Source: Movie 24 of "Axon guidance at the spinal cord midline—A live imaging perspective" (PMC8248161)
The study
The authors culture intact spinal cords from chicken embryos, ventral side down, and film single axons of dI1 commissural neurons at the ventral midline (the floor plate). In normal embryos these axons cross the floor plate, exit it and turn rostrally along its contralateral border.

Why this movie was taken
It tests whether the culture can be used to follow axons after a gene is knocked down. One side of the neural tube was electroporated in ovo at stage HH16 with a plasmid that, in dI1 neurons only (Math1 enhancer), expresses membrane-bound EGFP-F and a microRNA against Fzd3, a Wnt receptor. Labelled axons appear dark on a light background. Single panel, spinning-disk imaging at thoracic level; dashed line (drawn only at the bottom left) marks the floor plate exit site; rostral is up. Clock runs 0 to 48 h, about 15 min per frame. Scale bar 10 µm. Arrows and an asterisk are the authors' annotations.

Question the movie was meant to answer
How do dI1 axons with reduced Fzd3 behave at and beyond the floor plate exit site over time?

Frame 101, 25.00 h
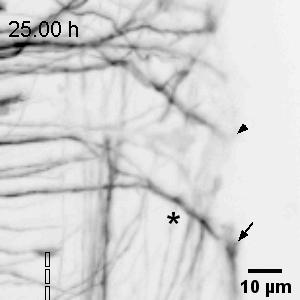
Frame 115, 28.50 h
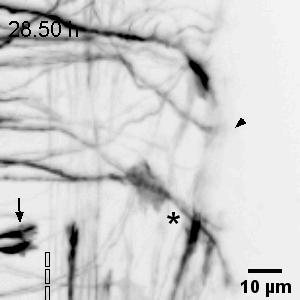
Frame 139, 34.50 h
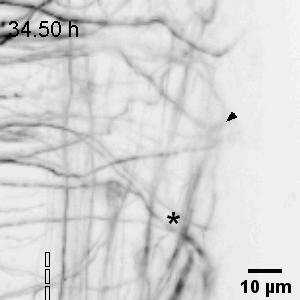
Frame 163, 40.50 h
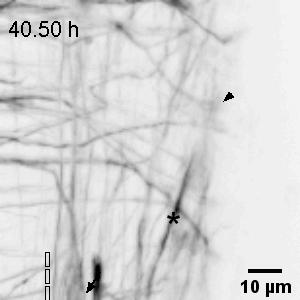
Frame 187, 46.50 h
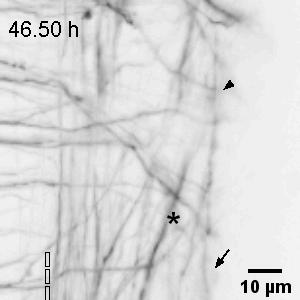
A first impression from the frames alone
One axon seems to stall inside the floor plate, just before the exit, for most of a day. Frames: a short transverse axon ends roughly 4-8 µm short of the dashed exit line at 26-27.25 h. An end at the matching place recurs in the sampled frames through about 45 h, moving rostrally by about as much as the arrowhead axon drifts with the tissue. The tip is thin at first, curled at 31.5 h, carries a small knob at 34.5 and 41 h, a larger bulb at 45.25 h, and looks beaded at 46.5 h. A stronger growth cone seen near this place at 25 h may be its arrival. The notes describe exit as robust and place stalls only beyond the border. If this is one axon, it failed at or before exit. Inference: it may be unable to leave the floor plate, for example through incomplete switching of responsiveness or through Fzd3-dependent signalling needed at exit, or it may be an unhealthy neuron. The bulb followed by beading resembles a dystrophic ending.

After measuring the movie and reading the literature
One axon halts at midline border for hours
In a cultured chick spinal cord with reduced Fzd3, one nerve fibre ends at about the far edge of the midline and stays there for about 20 hours while others grow past it, but a control cord also has a fibre that swells inside the midline and falls apart, so the stop cannot be pinned on losing Fzd3.

The cause of this event cannot be tested here: it is one axon in one of two Fzd3 movies, with no marker of knockdown or cell health. What can be checked is whether the axon is really there and really stuck.

A normal dI1 axon crosses the floor plate in about 5.6 h and turns in another 1.4 h, and the authors say axons do not pause while crossing. Every-frame crops show one transverse shaft with a free end through frames 104-183, 19.75 h. A ridge trace puts the end in the same window in 74 of 80 frames. The same trace gives a false end on 97 of 343 traces of other shafts and on a bright neighbour in 14 of 80 frames, so it supports the visual tracking but could not replace it. The end lies about 6-9 µm short of the dashed line and drifts rostrally with its neighbours. In frames 104-128 no shaft continues beyond it; later frames cannot decide this because a faint fibre runs close by. A similar end is seen from frame 82, with less certain identity.

The end thins, forms and loses knobs, and curls. It looks beaded at 46.5 h; its fate is then hidden by other growth cones. Three growth cones move from beside the tip to or past the line, at frames 101-105, 113-116 and 129-135. The first is the one the first reader took for its arrival. Only that one leaves a clearly separate shaft; the second starts at the tip and might be this axon's brief extension.

Two observations weaken the first reader's interpretation. At the tip's level another axon turns rostrally short of the line (85-88) and one runs lengthwise at the tip's position (154-159), so the tip may be at the working exit border. And a control-microRNA axon forms a bulb inside the line, holds it about 7 h, then beads and vanishes. Bulbs and beads are thus not specific to Fzd3 loss. Vehicle controls in a later paper using this culture show 3-4% aberrant axons.

The source reports exit-site stalling after Fzd3 knockdown (Figure 12c, Movie 25) but does not mention this end. Floor-plate stalling is published after Cables1, RabGDI and Ift88 loss, and stalling after Fzd3 loss is noted in a zebrafish paper.

My reading: a probable long-lived arrest of one axon at or just before the exit border, a further case of a known kind. A failing neuron and an Fzd3-related arrest cannot be separated.

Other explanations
(1) Successive axons pausing in one place. Against: the end is present in nearly every frame 104-183. For: at least 3 growth cones pass, only 1 leaves a clearly separate shaft, and identity before 104 is insecure. Probability 0.12.
(2) The axon continues beyond the tip, too thin or outside the imaged depth. Against: no continuation in 104-128, where a neighbour stays visible. For: later blocks inconclusive, z-stack unavailable, and the tracer gives false ends on 28% of other shafts. Probability 0.12.
(3) A retained branch of an axon that went on. The paper reports transient splitting with the other branch retracted. The 101-104 passer's shaft lies close to the tip, but a tip was already there at 92-100. Probability 0.07.
(4) Specific Fzd3-dependent failure to leave the floor plate. Not testable here: one axon, no match in Movie 25. Probability 0.1 as exit failure proper (part of the 0.35 for any Fzd3-related arrest).
(5) Drift or splicing artefact. Every-frame tracking and no duplicated frames speak against it. Probability below 0.02. Probabilities 1-3 overlap.

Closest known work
NEAREST: PMC8248161 (source, opened): stalling at the exit border after Fzd3 knockdown with a remodelling growth cone. Left as new: only that one unannotated end, 6-9 µm short of the drawn line, persists about 20 h while others pass.
PMC10617602 (Cables1, opened): same group; silencing Cables1 makes axons stall in the floor plate or at the exit site in vivo; live imaging shows failed/aberrant turns and a longer time at the exit site; different gene.
PMC11423920 (primary cilium, opened): Ift88 silencing makes axons stall in the floor plate or at the border; in the same live culture 3-4% of vehicle-control axons stall or turn caudally, so rare errors occur without knockdown.
PMC3520763 (RabGDI, opened): knockdown stalls axons within the floor plate, as Robo1 loss does; different pathway.
PMC5154073 (zebrafish fzd3a, opened): direction randomised, no stalling; states that loss of Fzd3 in mouse and chick leaves many axons that appear to stall.
PMC5779225 (Shisa2/Fzd3, opened): randomised and precocious turning; no match found.
PMC3104994 (srGAP3, opened): reviews floor-plate stalling in Slit/Robo mutants, none in srGAP3.

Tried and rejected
The automatic tip trace is noisy in 72-100, wrong in 140-142 and 145-147, and its own control gives false ends on 97 of 343 traces of other shafts; identity therefore rests on every-frame crops. The first reader's proposed arrival at 25 h was rejected: that growth cone passes by. Late-block tests for continuation were discarded because another fibre runs close by. My earlier statement that all passers leave separate shafts was withdrawn: clear for one. Movie 9 medians showed no clear equivalent, a weak negative. Movie 25 floor-plate side showed no match.

